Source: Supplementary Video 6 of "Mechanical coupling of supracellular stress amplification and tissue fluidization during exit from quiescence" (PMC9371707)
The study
The authors make confluent sheets of HaCaT cells (a human keratinocyte line) quiescent by removing serum, give serum back, and study the mechanical forces and cell movement in the sheet.

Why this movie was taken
It is the traction force microscopy of a confluent sheet deprived of serum for 48 h, then given serum (15% FBS). Cells sit on a soft (4 kPa) collagen IV-coated polyacrylamide gel containing fluorescent beads; bead displacements are used to calculate forces. Left, 'Raw data': phase contrast image of the cells. Middle: traction magnitude, the force per area on the gel (white to dark red, 20 to 120 Pa). Right: intercellular tension, calculated stress within the sheet (white to dark purple, 0 to 0.7 mN/m). Maps are overlaid on the cell image. The label at top left reads 'Quiescence' (red) before serum and 'Activated' (green) after. Frames are 16 min apart; the printed clock runs from 0 to 912 min. Axes are in µm, about 900 µm per side.

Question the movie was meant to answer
Do traction forces and intercellular tension change when serum is returned to a quiescent sheet, and if so when, where and for how long?

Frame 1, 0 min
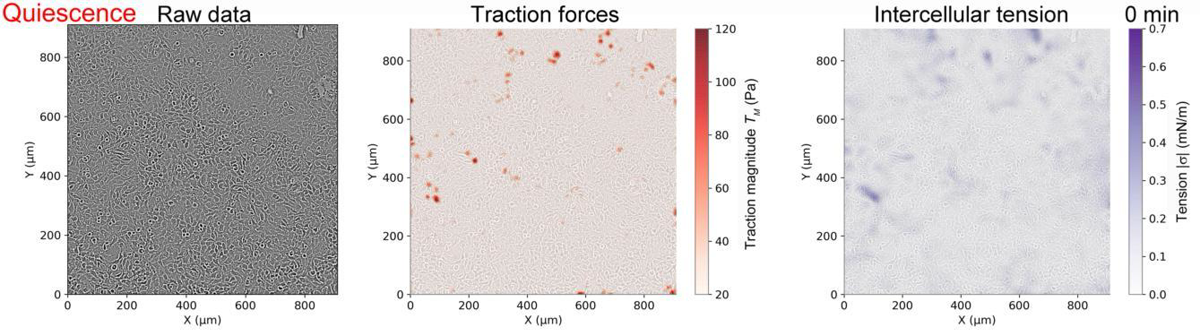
The system is a confluent sheet of HaCaT keratinocytes gripping a soft collagen IV gel. In such sheets, integrin adhesions couple each cell's actomyosin to the substrate, so contraction pulls on the gel as traction. Cadherin junctions, backed by desmosomes and keratin, pass whatever pull is not balanced locally to neighbours, and this builds intercellular tension. Serum carries growth factors and lipids such as LPA, which in other cells drive EGFR–ERK signalling, Rho–ROCK contractility and Rac-dependent protrusion. Returning it after 48 h of deprivation tests whether a crowded, resting sheet can re-engage this machinery, and whether the force rises everywhere or only in patches.

At present the sheet is mechanically quiet. The cells are tightly packed without gaps, yet most of them pull on the gel with less than about 20 Pa, the bottom of the scale. Only scattered spots a cell or so wide, mainly toward the margins of the field, reach 60–120 Pa. Tension is correspondingly near zero across most of the sheet, with a few faint patches near those spots, so little force is being relayed between cells. The cells are probably attached but weakly contractile; a single frame cannot show whether they move, and stress calculated near the field's edges is less certain.

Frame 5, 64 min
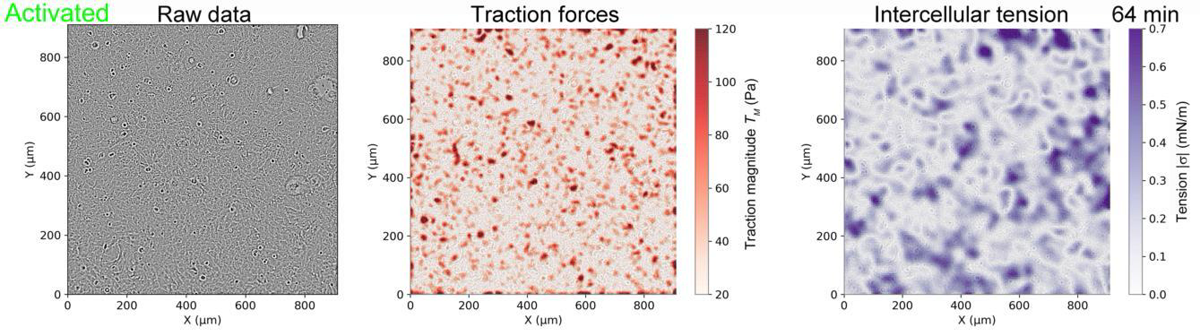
Serum makes the resting sheet contract almost everywhere within one 16-min frame interval. Through 48 min the cells stay quiet, with only a few persistent hot spots, so the earlier calm was a stable state. By 64 min, the first frame labelled Activated, cell-sized traction spots of roughly 40–120 Pa fill the whole field, with no wave spreading from the old spots or the margins. Each cell probably responds directly to the soluble signal.

This speed favours existing myosin and adhesions being switched on, probably by LPA or S1P in serum through Rho–ROCK, over new gene expression or division. A disturbance from the medium change could contribute; whether the force lasts will test that.

Tension rises with traction, reaching about 0.7 mN/m in patches often several cells wide, separated by low-tension gaps. Junctions therefore already relay force between neighbours, but unevenly, and whether the cells are moving together is not yet clear.

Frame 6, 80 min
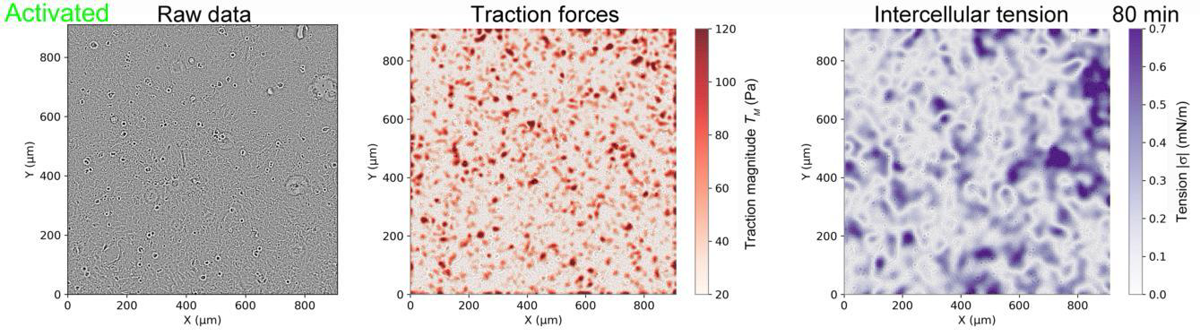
The sheet is still building its contraction while redistributing the load between neighbours. The area pulling above 40 Pa grows from about 27% to 33% of the field within 16 min, and the strongest pulls, above 80 Pa, spread over half as much area again. The cells are therefore still recruiting force one frame later, which makes a brief jolt from the medium change less likely, though only a longer record can exclude it.

Tension changes more than traction does. Several compact patches have faded, while others now reach the top of the scale, including one about 80 µm wide inside the sheet and a larger one at the field margin, where the calculation is less certain. Fainter bands link some of them, around low-tension gaps.

Tension depends on how neighbouring pulls line up as well as on their strength, so cells are probably reorienting their pulls, with junctions relaying the sum over several cells. The patches shift within 16 min, so no lasting sheet-wide pattern has formed. The layer stays gap-free, and collective movement is not yet evident.

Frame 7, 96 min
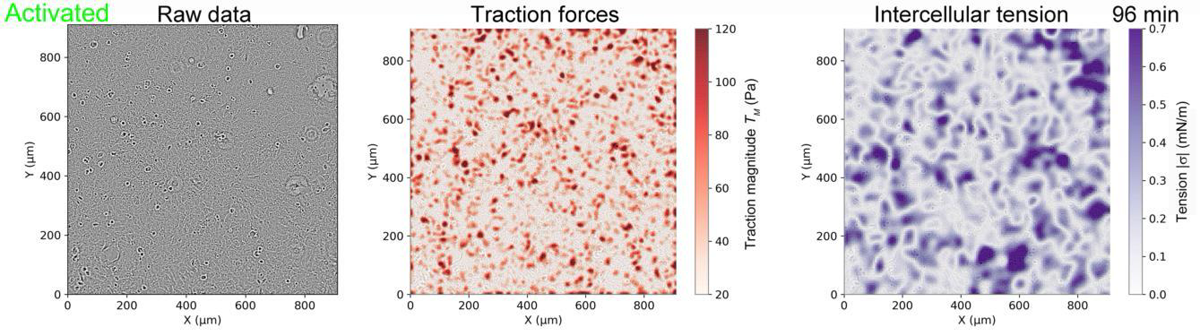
The sheet stays contracted, and its junctions now carry high tension at more sites. Traction spots remain dense and many still reach 80–120 Pa, at least 32 min after the response was first seen, so sustained signalling and myosin activity fit better than a passing jolt.

Some tension patches outlast one frame, which refines my earlier picture of rapid shifting. In the lower part of the sheet, two neighbouring patches stay in place and grow to about 60–90 µm, reaching the top of the scale. The strong interior patch shrinks, while an arched patch beside it strengthens, and new patches appear on the opposite side of the sheet.

Because overall traction changes little, the rise probably reflects groups of a few cells pulling in better-matched opposition, perhaps with cadherin junctions reinforcing under load, although junctions are not imaged here. Low-tension gaps still separate these groups, so coordination remains local, and sheet movement is not evident.

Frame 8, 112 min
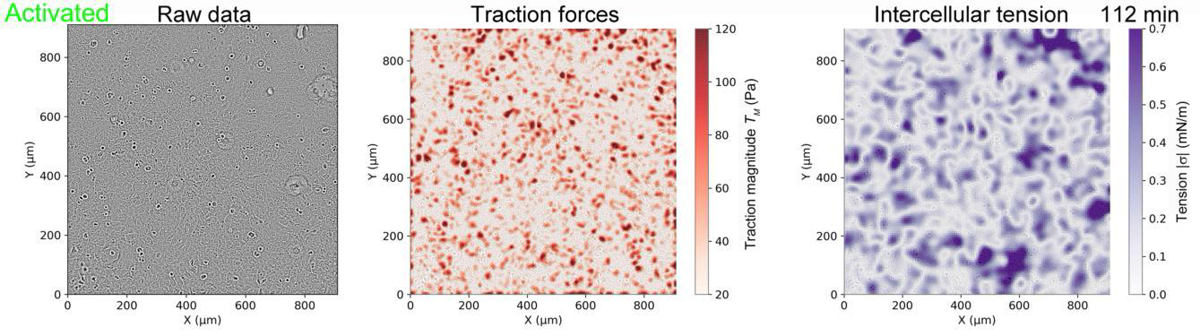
The sheet stays contracted, but many cell groups let their shared tension ease while a few keep theirs. Traction spots are about as dense as before, with many still near 80–120 Pa, so the contractile drive continues at least 48 min after the response was first seen.

Much of the interior tension weakens in place: the arched patch shrinks to a compact core, the strong patch beside it fades, and so do several on the opposite side. The lower pair remains at the top of the scale, and patches at the upper margin merge into a band, though stress there is less certain.

The rise at 96 min was therefore not the start of a sheet-wide build-up, which weakens the idea of general junction reinforcement under load. Probably the balance of pulls between neighbours keeps shifting while each cell stays contractile. Many patches remain recognisable where they were, giving no sign of large collective displacement yet.

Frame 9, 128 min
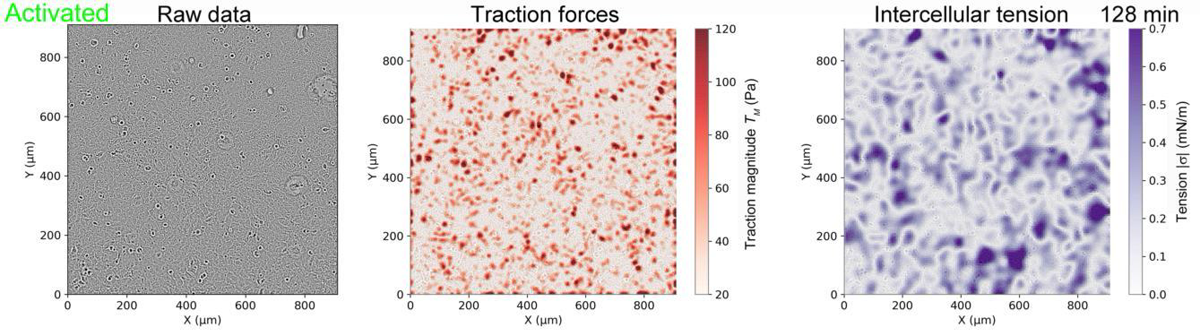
The sheet remains activated, but its shared tension keeps easing in parts of the interior. Traction spots still cover the field and many reach 80–120 Pa. They look slightly sparser and paler in the interior, a difference too small to call a decline from one frame. Serum-driven contractility has therefore lasted at least 64 min since the response was first seen.

The compact core left from the arched patch drops from the top of the scale to about 0.4–0.5 mN/m and spreads out, while a neighbouring spot holds its tension. The upper-margin band breaks into pieces and patches along the adjacent side margin strengthen, although stress there is less certain. The lower pair persists, now for at least three frames.

Some cell groups thus probably keep opposed pulls for over half an hour while others realign and cancel less load through their junctions. Landmarks in the cell layer barely move, so strong traction has not yet produced visible collective migration; the pulls may still point in too many directions.

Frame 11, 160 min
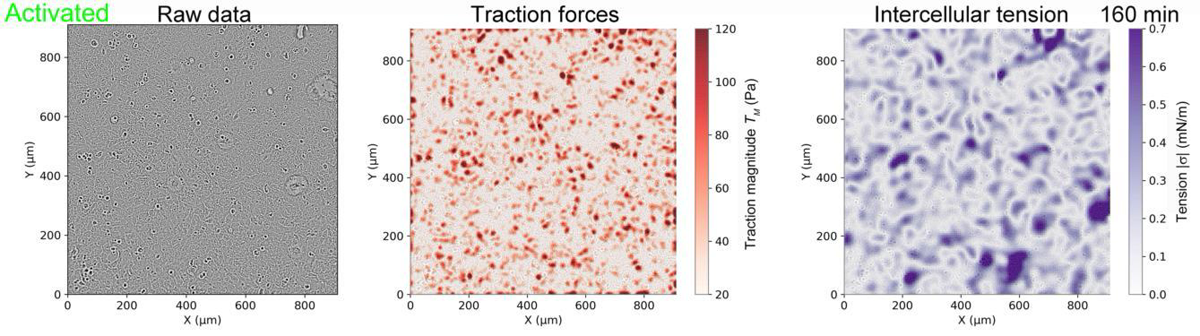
The cells keep pulling on the gel, while the tension they share contracts into smaller, more isolated groups. Traction spots remain dense and many still reach 80–120 Pa, at least 96 min after the response was first seen. The slight interior thinning suspected at 128 min has not become a clear decline.

Tension relaxes unevenly in time. Its layout is largely preserved at 144 min, when one broad interior patch even strengthens at its core, but by 160 min that patch has narrowed to a bent strip and much of the tension along the adjacent side margin has faded. A new compact spot appears nearby. One of the lower pair shrinks while its partner stays at the top of the scale.

With traction sustained, the simplest reading is that neighbouring cells are reorienting their pulls so that fewer oppose each other over several cells. Partial loosening of junctions could look similar, although no gaps open. Cell landmarks still barely shift, so local force rearrangement continues without evident collective migration.

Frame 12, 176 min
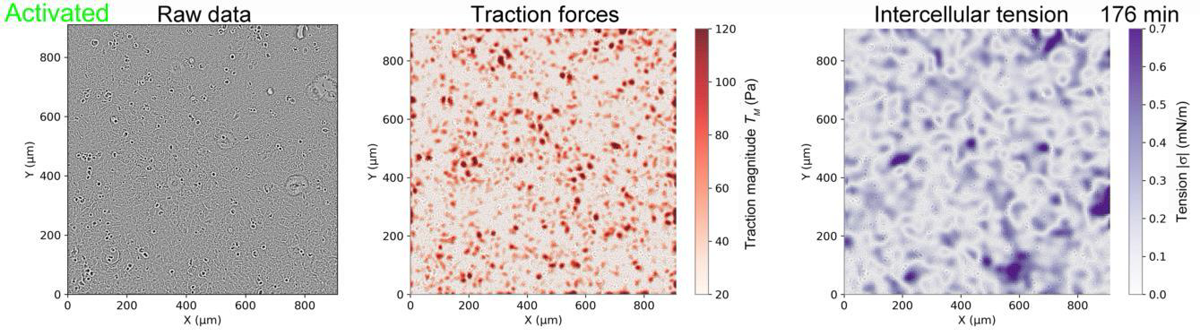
The sheet keeps contracting, but several cell groups share less tension than 16 min ago. Traction spots stay dense and many still reach 80–120 Pa, at least 112 min after the response was first seen, with at most slight weakening of peaks near the upper margin.

The bent interior strip breaks up: one end keeps a compact peak near 0.7 mN/m, while its other core falls to roughly 0.4. Another compact patch lower in the interior also drops by about half as an elongated one strengthens beside it. The smaller of the lower pair shrinks further, while its partner stays at the top of the scale but changes shape, extending toward the smaller one.

Loss beside gain suggests that load is handed between neighbouring groups as their pulls realign, rather than contractility failing, though the maps cannot show pull direction. The layer remains gap-free and its landmarks nearly fixed, so collective migration is still not evident.

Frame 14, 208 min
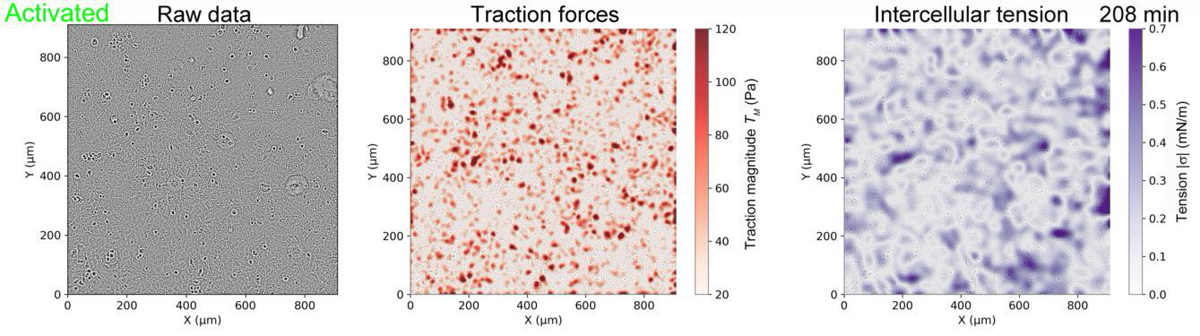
The sheet stays contracted, but even its most durable tension-bearing group now gives way. Traction spots remain dense, with many at 80–120 Pa, at least 144 min after the response was first seen, so myosin drive and adhesion to the gel persist.

The loss of tension is not steady. At 192 min several groups tighten, including the surviving partner of the lower pair, which had stayed at the top of the scale since 96 min. Within the next 16 min it falls to roughly 0.4–0.5 mN/m and spreads out, and several compact interior patches weaken too. An elongated patch nearby instead rises to about 0.7 mN/m, and the adjacent side margin strengthens, though less certainly.

Tension therefore drops without matching loss of traction, which again favours neighbours rebalancing their pulls, perhaps as cells begin to polarise; junction remodelling is also possible. Landmarks remain nearly fixed and no gaps open, so collective migration is still not evident.

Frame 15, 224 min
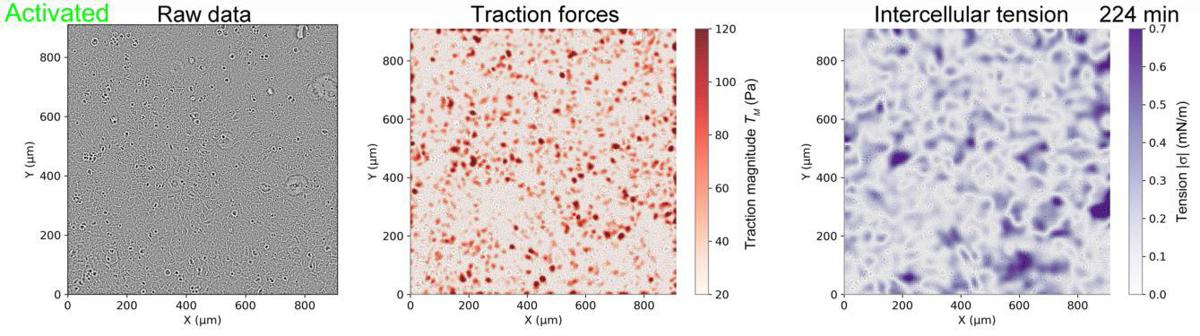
The sheet stays contracted, and several cell groups tighten again. The durable lower group rebuilds within 16 min from about 0.5 to 0.7 mN/m, as a broader patch close to its old position, so its fall at 208 min was a dip and not, as I wrote, a lasting loss.

Interior tension elsewhere condenses from diffuse, weak areas into compact patches a few cells wide, some of them new. The elongated patch that had just peaked weakens and bends, while cells nearby take up more load. Traction spots remain dense, many at 80–120 Pa, at least 160 min after the response was first seen, although one interior area pulls more weakly than its surroundings.

Tension thus fluctuates around sustained contractility rather than declining steadily. Neighbours probably shift repeatedly between opposing and releasing one another's pulls, and recovery in place suggests that junctions there still transmit load. Landmarks barely move, so collective migration is still not evident.

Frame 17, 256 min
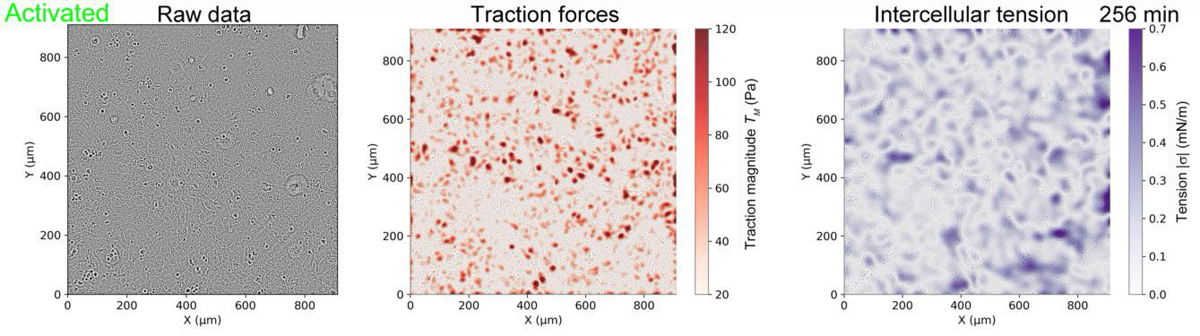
The sheet is still activated, but its contractile drive now seems to weaken along with the tension it carries. Many cells still reach 80–120 Pa, 192 min after the response was first seen. Yet traction spots become sparser and paler by 256 min, and the weakly pulling interior area noted at 224 min persists and widens.

Tension falls modestly at first, then more sharply and widely in the last 16 min. The durable lower group keeps its place but drops from the top of the scale to a core near 0.5 mN/m, and several interior patches fade or break up. Against this trend, one elongated patch strengthens to about 0.7.

Realignment of pulls alone explains this less well than the earlier dips, because traction thins too. Rho–ROCK signalling or adhesion to the gel may be partly adapting, though a similar dip recovered at 224 min. Landmarks remain nearly fixed and no gaps open, so neither collective migration nor sheet rupture accounts for the loss.

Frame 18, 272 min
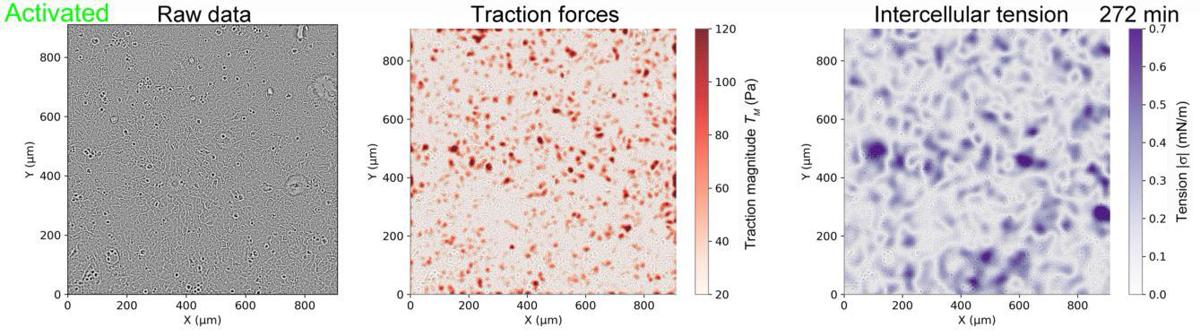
The sheet rebuilds tension in local cell groups within 16 min, while its traction keeps thinning. Cells still pull at up to 80–120 Pa, 208 min after the response was first seen, but the area pulling above 40 Pa falls from about 21% to 18%. The weakening of contractile drive seen at 256 min is therefore continuing, whereas the tension loss was at least partly a reversible dip.

The load returns in new places. The elongated interior patch breaks into smaller spots while a group about 80 µm wide beside it reaches 0.7 mN/m, another compact group peaks across the interior, and near the lower margin several peaks form beside a partial ring around low-tension cells. A patch just above that ring disappears. The weakly pulling interior area also carries little tension.

Neighbours may be realigning their pulls across junctions that still transmit load. However, nearly the whole tension map changes at once while the traction spots mostly keep their places, so the stress calculation, which depends on assumptions at the field's edges (PMC3585344), could contribute. The cells show no common displacement, so collective migration is still not evident.

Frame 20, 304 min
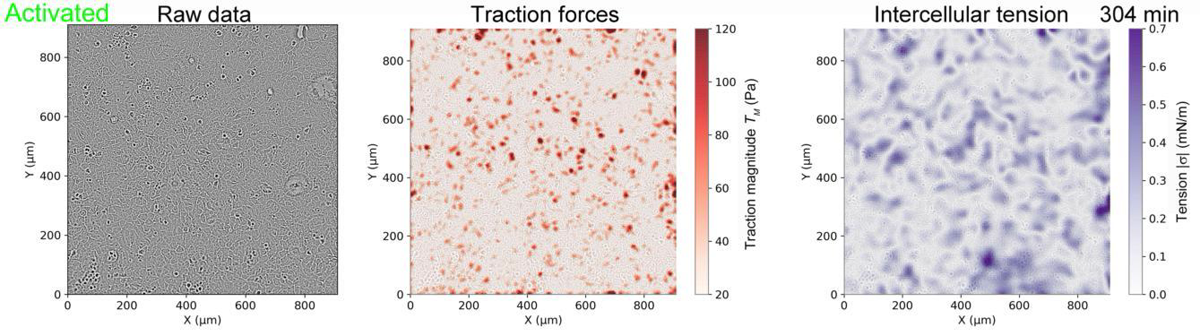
The sheet is now losing shared tension widely, and its pull on the gel is weakening too. The cell groups that tightened by 272 min mostly hold their load through 288 min, then give way within the next 16 min. Both strong mid-sheet groups drop from about 0.7 to roughly 0.3–0.4 mN/m or less, and the partial ring near the lower margin dissolves, leaving one compact core near the top of the scale.

Traction spots also become sparser and paler, especially in the lower half, although scattered cells still reach 80–120 Pa, 240 min after the response was first seen. Because traction did not recover with tension at 272 min, this further thinning strengthens the case for a slow decline in contractile drive, probably through fading Rho–ROCK signalling or adhesion turnover. The abrupt tension loss probably adds realignment of pulls between neighbours, and might still reverse. The layer stays gap-free and its landmarks nearly fixed, so neither rupture nor evident collective migration explains the loss.

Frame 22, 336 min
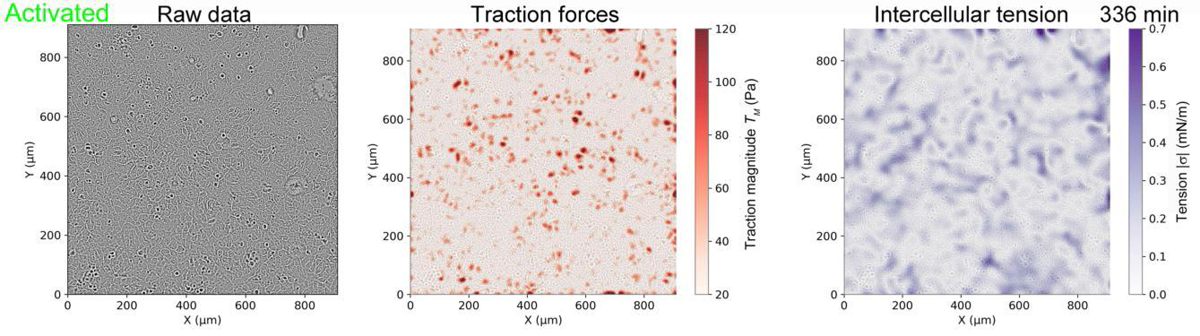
The sheet is relaxing further, in an uneven way: several cell groups tighten briefly, then nearly all give way together. By 320 min, compact groups in the middle and on one side of the sheet reach about 0.6–0.7 mN/m, while the core near the lower margin stays at the top of the scale. Within the next 16 min these peaks mostly vanish and the lower core falls to roughly 0.4–0.5, leaving weak, diffuse tension across the interior.

Traction also thins, most clearly in the lower half, supporting a slow decline in contractile drive. Yet some cells still reach 80–120 Pa, 272 min after the response was first seen. A mid-sheet cluster keeps its strong pull while the tension peak beside it disappears, so its neighbours probably stopped opposing it.

Fading Rho–ROCK activity and local realignment therefore probably act together. Landmarks barely move and no gaps open, so collective migration is still not evident.

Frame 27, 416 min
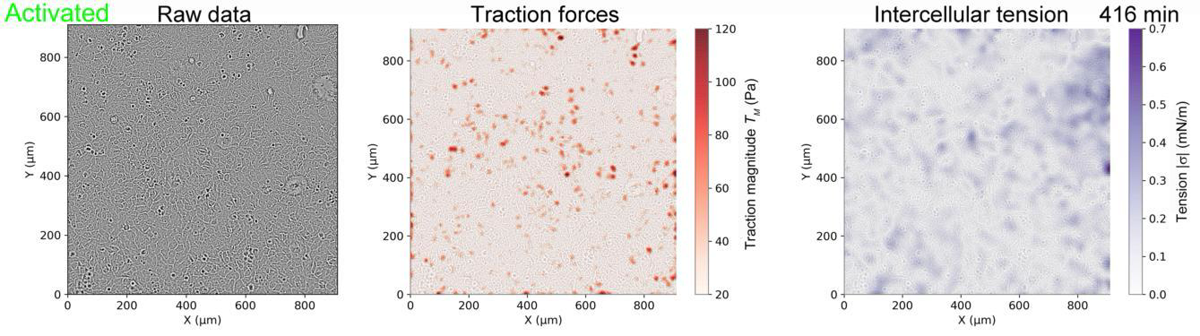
The sheet is drifting back toward a low-force state, though more of its cells still pull than before serum. Over these 80 min the area pulling above 40 Pa falls from about 9% to 4%, in both halves of the field; it was 1% or less before serum. Scattered cells, mainly through the middle and upper sheet, still reach 80–120 Pa, 352 min after the response was first seen.

Tension takes a less direct path. Compact groups tighten at 368 min, with peaks near 0.5 mN/m, and several persist through 384 min. They soften by 400 min, and by 416 min most of the interior is near or below about 0.2. A broad load remains along one side margin, where stress is less certain. The map is almost wholly redrawn at 368 and again at 400 min while traction spots mostly keep their places, so the stress calculation may add to real realignment of pulls.

Falling Rho–ROCK activity, as receptors desensitise or serum lipids are consumed, would fit the traction decline but is not measured here. Cells now jostle slightly faster, at about 4–5 µm/h compared with 2–3 µm/h earlier, but without a shared direction. The layer stays gap-free, and collective migration is still not evident.

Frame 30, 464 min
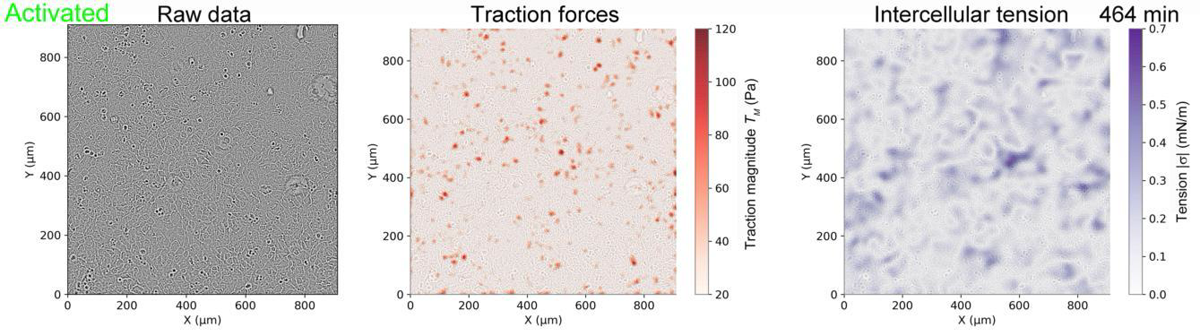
The cells begin to move as tension reappears on a weak traction base. The layer shifts at about 6 µm/h from 432 to 448 min and about 8 µm/h by 464 min, nearly twice the speed around 416 min. Ring-shaped marks in the field stay fixed, so the cells are moving and the stage is not drifting. Directions still vary between neighbourhoods, so this is the start of migration with little coordination.

Through 448 min interior tension stays mostly at or below about 0.2 mN/m, and the load along the side margin shrinks. Within the next 16 min compact and elongated patches appear in many parts of the sheet. A mid-sheet group reaches about 0.5 mN/m beside a cell that was already pulling strongly at 448 min. Traction spots are no denser than before, and only a few cells still pull near the top of the scale, 400 min after the response was first seen.

Movement therefore starts when most of the strong pulling is over. Moving groups may push and pull on their neighbours through junctions, which would raise tension without more traction. However, so widespread a switch in one frame could partly reflect the stress calculation, so persistence matters.

